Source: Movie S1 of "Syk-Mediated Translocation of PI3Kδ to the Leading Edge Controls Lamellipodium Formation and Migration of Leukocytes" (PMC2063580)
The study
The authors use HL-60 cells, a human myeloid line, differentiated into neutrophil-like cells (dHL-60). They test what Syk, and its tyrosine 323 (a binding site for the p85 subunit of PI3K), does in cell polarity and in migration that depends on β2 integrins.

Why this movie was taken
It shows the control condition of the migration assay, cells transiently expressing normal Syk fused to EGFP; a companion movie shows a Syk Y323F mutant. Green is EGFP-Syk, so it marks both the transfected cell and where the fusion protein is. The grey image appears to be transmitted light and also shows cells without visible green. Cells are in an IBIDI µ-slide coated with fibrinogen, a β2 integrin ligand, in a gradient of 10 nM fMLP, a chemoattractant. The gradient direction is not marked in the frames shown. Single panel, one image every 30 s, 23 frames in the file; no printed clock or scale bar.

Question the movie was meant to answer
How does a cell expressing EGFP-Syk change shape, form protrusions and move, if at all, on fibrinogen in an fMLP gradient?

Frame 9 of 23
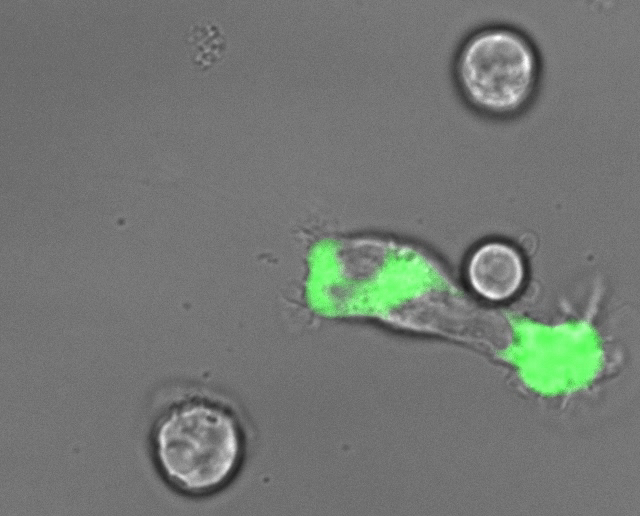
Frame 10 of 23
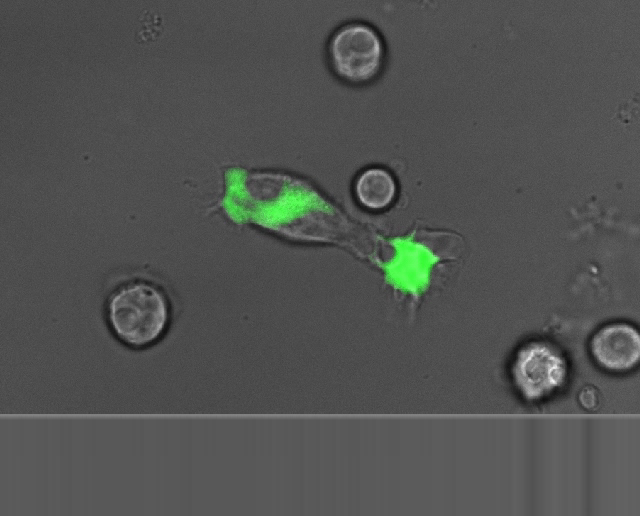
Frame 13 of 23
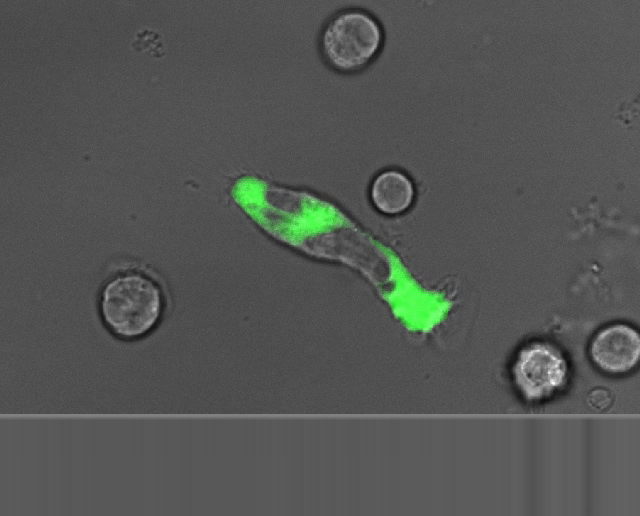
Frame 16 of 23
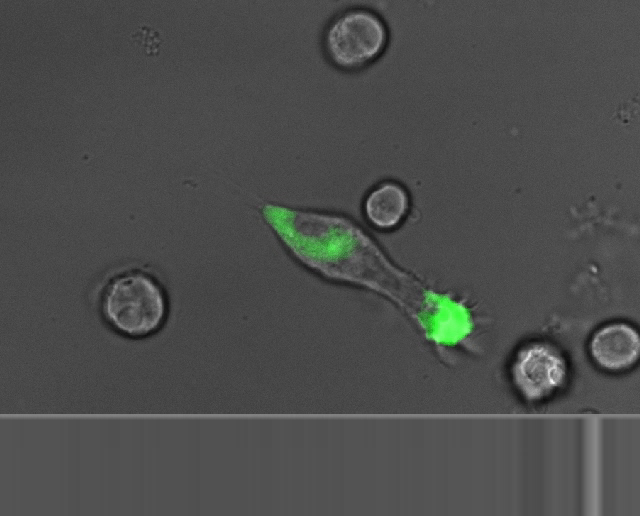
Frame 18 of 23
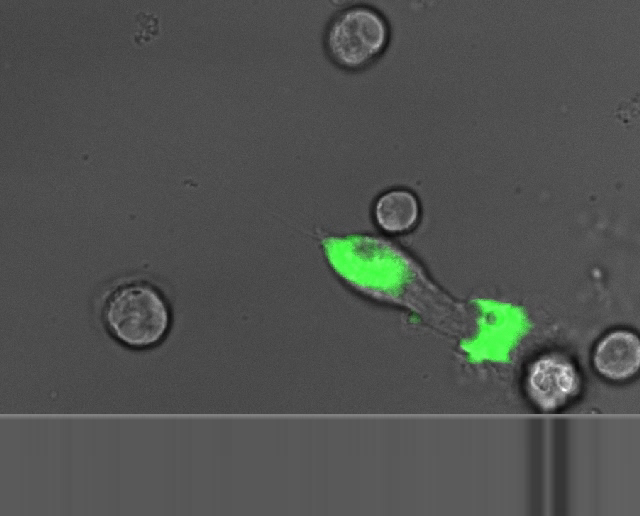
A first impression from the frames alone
A cytoplasmic channel beside the presumed nucleus opens, feeds a side lobe, then breaks within about a minute. Seen: a Syk-bearing strip runs along the neighbour-side flank in frames 11-13. In frame 14 a large Syk-filled lobe bulges from that strip. By frame 15 the lobe is gone, the strip is broken into a small patch in the neck, and the rear has thinned into a tail. Over the whole movie the link between pools is also intermittent: visible in frames 2-5, absent or very faint in about 7-10 and 16-18, and reopened around the body in 21-23. Established: rear myosin contraction can drive cytoplasm forward in crawling cells. Inference: the bulky Syk-free body may act as a leaky plug, and contraction may force cytoplasm through a side gap and inflate a lobe there. The lobe would then be set by hydraulics and nuclear position as well as by actin signalling. Caveat: signal also falls generally in frame 15 and faint signal is clipped, so an apparent break may be a thin link below threshold.

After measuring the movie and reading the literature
Brief side protrusion joined to cell's front
In one crawling neutrophil-like cell a side protrusion appeared for a single frame, broadly joined to the cell's front; whether cytoplasm flowed past the nucleus to fill it was never tested, and the apparent break in the link behind it may be only a display cut-off.

What is missing comes first. There is no actin marker, DNA stain, inert dye, 3D or unclipped signal, so neither actin growth nor cytoplasmic flow was tested. Everything below concerns one cell and one lobe in the stated window.

The cell has a rear and a front EGFP-Syk pool separated by a bulky Syk-free body, probably a nucleus or nuclear lobe. In frame 14 the neighbour-facing flank bulges outward about 14-17 pixels with spiky edges; the bulge is absent in frames 13 and 15. That part is real.

The lobe is broadly joined to the front, with a narrow neck behind it, and in frame 13 the strip fades from the front to nothing beside the rear pool. I had taken the neck's position as strong evidence for front origin. It is not: the weakest section lies mid-cell in 22 of 23 frames. Timing is more informative. With either drift reference or none, the rear tip stalls over frames 13-15 while the cell lengthens, and strong retraction starts only in frame 16. A rear squeeze did not visibly precede this lobe.

Some measurements favour the reader. The link is strongest within frames 11-14 exactly when the lobe appears. At a similar bulge in frame 4 the link is also at a peak and the cell shortens. After frame 14 the rear-to-front signal ratio falls from 0.98 to 0.60, although total signal falls too and the ratio recovers by frame 18. Contraction evidence thus splits one against one. Good links in frames 1-2 and 22-23 bring no such separate lobe.

The break cannot be trusted. The display has a flat floor and total green halves between frames 14 and 15. Subtracting an offset splits frame 14's link; scaling does not. In Figure 1E, panel 5 (matched by eye to frame 9) has spurs nearly meeting where the movie has no link, while panel 4 (frame 7) keeps a gap. These matches also leave absolute timing uncertain about twofold.

The best guess is a transient lateral pseudopod, about 65%. The paper reports several lamellipodia in 29.7% of control cells. HL-60 pseudopods are known to be actin-filled lamellae (PMC5614560), and lateral edges respond strongly to PI3K signals (PMC10553818). Pressure-driven flow and nuclear pistons are established ideas for confined cells (PMC12867410); a model paper says the nucleus rides easily in 2D (PMC7480866).

Movie S2 shows one spread cell without a neck and neither repeats nor refutes the event. What remains new is a single instance. Fast 3D imaging of inert dye, DNA and actin, with rear photoactivation, would decide.

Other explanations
1) Rear contraction forces cytoplasm through a side gap and inflates the lobe, about 15%. For: link strongest in both bulge frames (2 of 2: 4 and 14); cell shortens at frame 4; later R/F fall. Against: at frame 14 the rear stalls, the cell lengthens 254 to 267, rear area grows 3980 to 4503 and R/F does not fall (0.93 to 0.98); strong retraction (from frame 16) follows lobe loss. Contraction evidence therefore splits 1 for, 1 against. Pool sums are weak because of frame-wide brightness jumps and saturation.
2) Break alone is a display/focus effect on a continuous link, about 55%; compatible with the other readings. For: subtraction control; Fig. 1E panel 5, matched by eye to frame 9, has two fine spurs nearly meeting where the movie has no link. Against: panel 4, matched to frame 7, keeps a gap; simple scaling leaves frame 14's link intact.
3) Neighbour attracts the lobe, about 10%. For: both bulges face it (2 of 2). Against: a gap remains in 14; one cell.
4) Pressure bleb without flow past the nucleus, about 10%. Against: spiky, not smooth, outline; no cortex marker.

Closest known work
Nearest: PMC5614560 (opened, passages): HL-60 pseudopods are thin, actin-filled lamellae followed from initial emergence to retraction and distinct from blebs; same cell line and protrusion class. Left as new: only one instance in an EGFP-Syk cell beside a thin cytoplasmic link. PMC2063580 (source, opened): same cell; multiple lamellipodia and Syk enrichment, but no discussion of the link. PMC10553818 (opened, passages): lateral edges of HL-60 cells are especially responsive to PI3K signals; optogenetic, not spontaneous. PMC12867410 (opened, passages): reviews pressure-driven forward flow and the nuclear piston in confined or 3D cells; same concept as the proposed plug, different setting. PMC7480866 (opened, passages): model of rear squeezing in matrix; says the nucleus rides effortlessly in 2D. PMC5248932 (nuclear piston): could not be opened, known only through citation.

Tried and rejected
Pool sums as a flow test: no rear depletion at 13-14, later R/F fall; confounded by brightness jumps and saturation. Pinch position as proof of front origin: rejected as proof because the weakest section is mid-cell in 22 of 23 frames. Dimming control: scaling and subtraction disagree for frame 14, so the break is undecidable. Drift: two references disagree by up to about 20 px in some frames, so rear tip was repeated with both and with none. Magnification changes between frames 9 and 10, so areas were not compared across it. Movie S2 lacks the geometry for a negative control. Searches found no report of such a side channel; they cover open titles and abstracts only.

